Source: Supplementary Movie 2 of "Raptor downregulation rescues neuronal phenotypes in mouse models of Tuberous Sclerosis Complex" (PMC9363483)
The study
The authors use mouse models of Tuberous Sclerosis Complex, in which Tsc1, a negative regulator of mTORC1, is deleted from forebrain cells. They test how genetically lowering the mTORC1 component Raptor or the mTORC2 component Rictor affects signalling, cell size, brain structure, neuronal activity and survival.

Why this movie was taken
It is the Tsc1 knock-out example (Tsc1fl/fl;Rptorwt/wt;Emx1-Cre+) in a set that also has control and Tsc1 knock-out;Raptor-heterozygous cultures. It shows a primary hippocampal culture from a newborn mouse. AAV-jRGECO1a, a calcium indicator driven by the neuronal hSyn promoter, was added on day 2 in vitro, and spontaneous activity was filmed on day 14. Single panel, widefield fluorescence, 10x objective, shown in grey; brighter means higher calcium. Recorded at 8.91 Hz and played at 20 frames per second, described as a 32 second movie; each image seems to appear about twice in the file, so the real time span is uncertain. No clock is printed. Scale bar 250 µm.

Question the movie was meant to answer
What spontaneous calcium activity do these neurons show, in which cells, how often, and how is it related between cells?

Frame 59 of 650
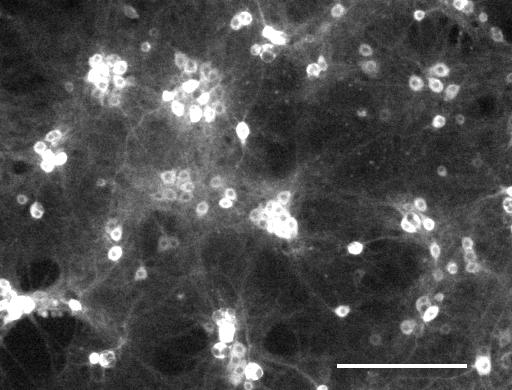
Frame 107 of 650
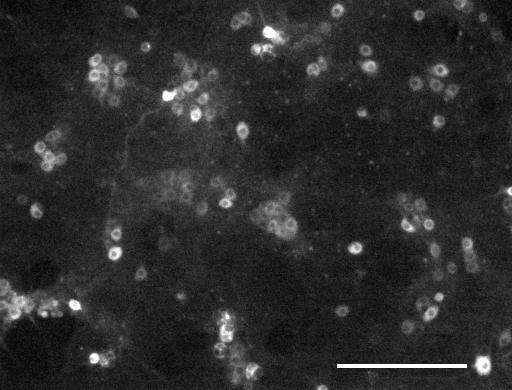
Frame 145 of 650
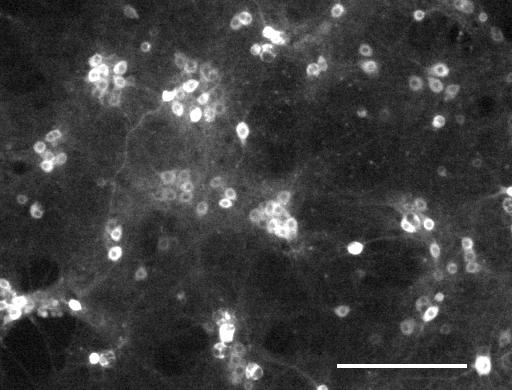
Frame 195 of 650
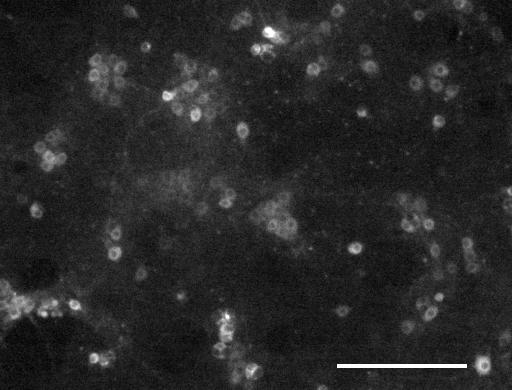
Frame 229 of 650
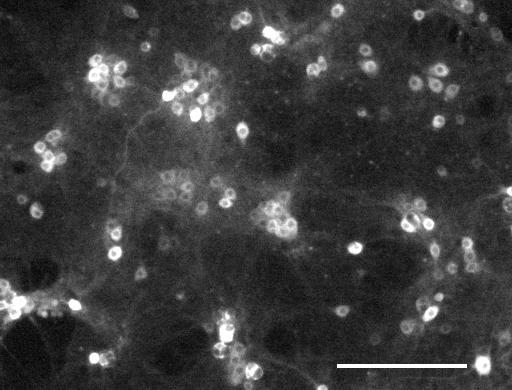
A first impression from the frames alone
The order and spacing of shared bursts may repeat: two successive cycles of about 250 to 280 frames look like stretched copies of each other. The notes call burst timing irregular. Aligning the noted event times on the bursts at about 57 and 309 suggests otherwise. After 57, events follow at about +34, +58, +70, +88, +140 and +172 frames (91, 115, 127, 145, 197, 229). After 309 they follow at about +42, +58, +84, +100, +150 and +188 (351, 367, 393, 409, 459, 497). A new cycle then begins at +252 (309) and +278 (587). Each cycle is one burst, four strong refirings, a rest of about 50 frames, one burst with a single strong refiring, then the longest rest (80 to 90 frames). A third cycle from 587 would predict an event near +58, and a burst does come at 645, although the expected strong refiring near +34 to +42 is missing, with only a weak ripple near 619. The calcium still clearing at frame 1 fits a preceding event of the same kind. If real, this means a slow variable with a period near 14 or 28 s (depending on frame duplication) organises several bursts, perhaps slow vesicle-pool recovery, a slow potassium current or pump current, or astrocyte glutamate handling. It would also explain why the longest episode was followed so soon by another burst: both belong to one super-episode. Event times come from the frames; the alignment is post hoc, rests on two cycles, and ignores smaller ripples, so chance is a serious alternative.

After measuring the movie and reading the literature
Repeating burst cycle: suggestive, probably chance
In one Tsc1 knock-out culture two stretches of whole-network bursting resemble stretched copies of each other, but there are only two of them, the third does not follow the pattern, and the resemblance is weak once the natural clustering of bursts is allowed for, so chance remains the likeliest explanation.

Neurons in this Tsc1 knock-out culture fire together: the field flashes, refires several times before calcium clears, then rests. The first reader proposed that one long episode and one short one form a cycle that then repeats, stretched. The decisive test, more cycles from the same culture, cannot be run. The one partial test inside the movie went against the idea: after frame 587 the expected strong refiring is missing (the ripple at 619 reaches only 22 of 103 regions), so two of three cycles fit, and those two suggested the pattern.

The events themselves are real. Sixteen strong rises fall at the stated frames, and each involves 97-103 of 103 measured regions; eight smaller ripples that were checked involve 22-74, and quiet frames at most one. A brightness step near 529 is background light.

The resemblance has some support. Intervals seven events apart correlate at r=0.89, with p=0.007-0.015 against freely shuffled intervals and about 0.05 when whole episodes are kept and only their order is shuffled. The event size used falls in a natural gap, which counts against dismissing it as hand-picked.

It also has clear weaknesses. Adding the smaller refirings or raising the cut-off drops the correlation to between -0.10 and 0.59. If surrogates may choose the cut-off too, they match 14-23% of the time, and a true copy with 10% jitter would score 0.99 rather than 0.885. The autocorrelation peak near 264 frames is equalled in 29% of episode reorderings. Four episodes with 4, 1, 4 and 1 refirings alternate by chance one time in three.

Other recordings say little. Three movies have too few large bursts, and the fourth, Raptor-heterozygous, shows no repeat. The paper's 224 s knock-out trace in Fig. 7f, read by eye, shows none either. Simulation says that trace would probably reveal a strict repeating template but would reveal a loose long-short cycle only 29% of the time, so it excludes little.

Clustered bursts with noisy restart are enough to explain what is seen. Rises are larger when calcium has cleared, partly because of display and indicator ceilings. No mechanism was tested. Superbursts with conserved structure are known in cortical cultures. The paper plots the bursts but not their order; Fig. 7 and Supplementary Figs 7, 8, 10 and 11 were all viewed. The period is uncertain, perhaps 28-31 s. I judge coincidence about 80% likely and a real slow cycle in this one culture about 15%.

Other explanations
1) A slow state spanning several bursts, period about 250-280 frames (about 15%). For: r=0.89 on near-whole-network events; p=0.007-0.05. Against: third cycle; looser match than a 10%-jitter copy; Fig. 7f shows none (interval lag r=0.32, p=0.17; autocorrelation at 12-35 s 0.19, p=0.24; window r=0.65, p=0.67). Limits of that check: times read by eye, all peaks counted, possibly another culture. In simulation its interval test detects a fixed repeating seven-interval template in 100%, 93%, 72% and 55% of cases at 10, 20, 30 and 40% jitter, but a long-short cycle with varying refiring counts in only 29%. So it speaks against a strict cycle, hardly against a loose one.
2) Alternating long and short episodes with no timing memory (about 4%). For: 4,1,4,1. Against: then 0; runs between rests in Fig. 7f are 3, 6, 3, 10, 11, 6, 1, 2, 1.
3) Artefact (about 1%). Light step and small image shift exist; burst times unaffected, and the two cycles differ in ripples and durations, so no spliced repeat.
Untested: vesicle pools, potassium or pump current, astrocyte glutamate.

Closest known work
Nearest opened: PMC1420316, cortical cultures with superbursts, i.e. tight clusters of bursts with highly conserved internal structure, IBIs 1-300 s. Same: clustered bursts and the idea of conserved order. Differs: cortical, electrode arrays, long recordings of 58 cultures. What would be left as new: only a long-then-short order in a Tsc1 knock-out hippocampal culture, resting on two cycles.
PMC5665536 (opened): model in which astrocytic recycling sets ~10 s inter-burst intervals and sub-bursts are ~100 ms; no multi-burst cycle.
PMC9363483 (source, opened): same data; no cycle reported.
Abstract openings only: PMC5802926 (rhythmically repeated superbursts in dense hippocampal cultures), PMC4446271 (reverberation from depression-facilitation), PMC4815764 (repeating patterns within bursts), PMC7574213 (TSC2 patient-derived networks).

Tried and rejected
My first argument that the event cut-off is arbitrary: weakened, since it falls in an amplitude gap and separates 97-103 from 22-74 of 103 regions in the events tested. Per-region autocorrelation (103 of 103 at 240-290 frames): rejected as replication, because all regions follow one network signal. Raw autocorrelation peak: rejected, equalled in 29% of episode orders. Movie 4's 0.93: two bursts only. Third-cycle trace correlation (0.80 with 309, 0.77 with 57, 0.72 with 197, 0.66 with 459, 0.57 with 113, 0.32 with 409): rejected, since other rest-initiated bursts correlate too. Matching the movie to part of Fig. 7f by eye: no clear match. A check stopped with an index error partway; the unfinished tests were rerun in checks. Every second file frame was available; Fig. 7f times are good to about 0.3 s.

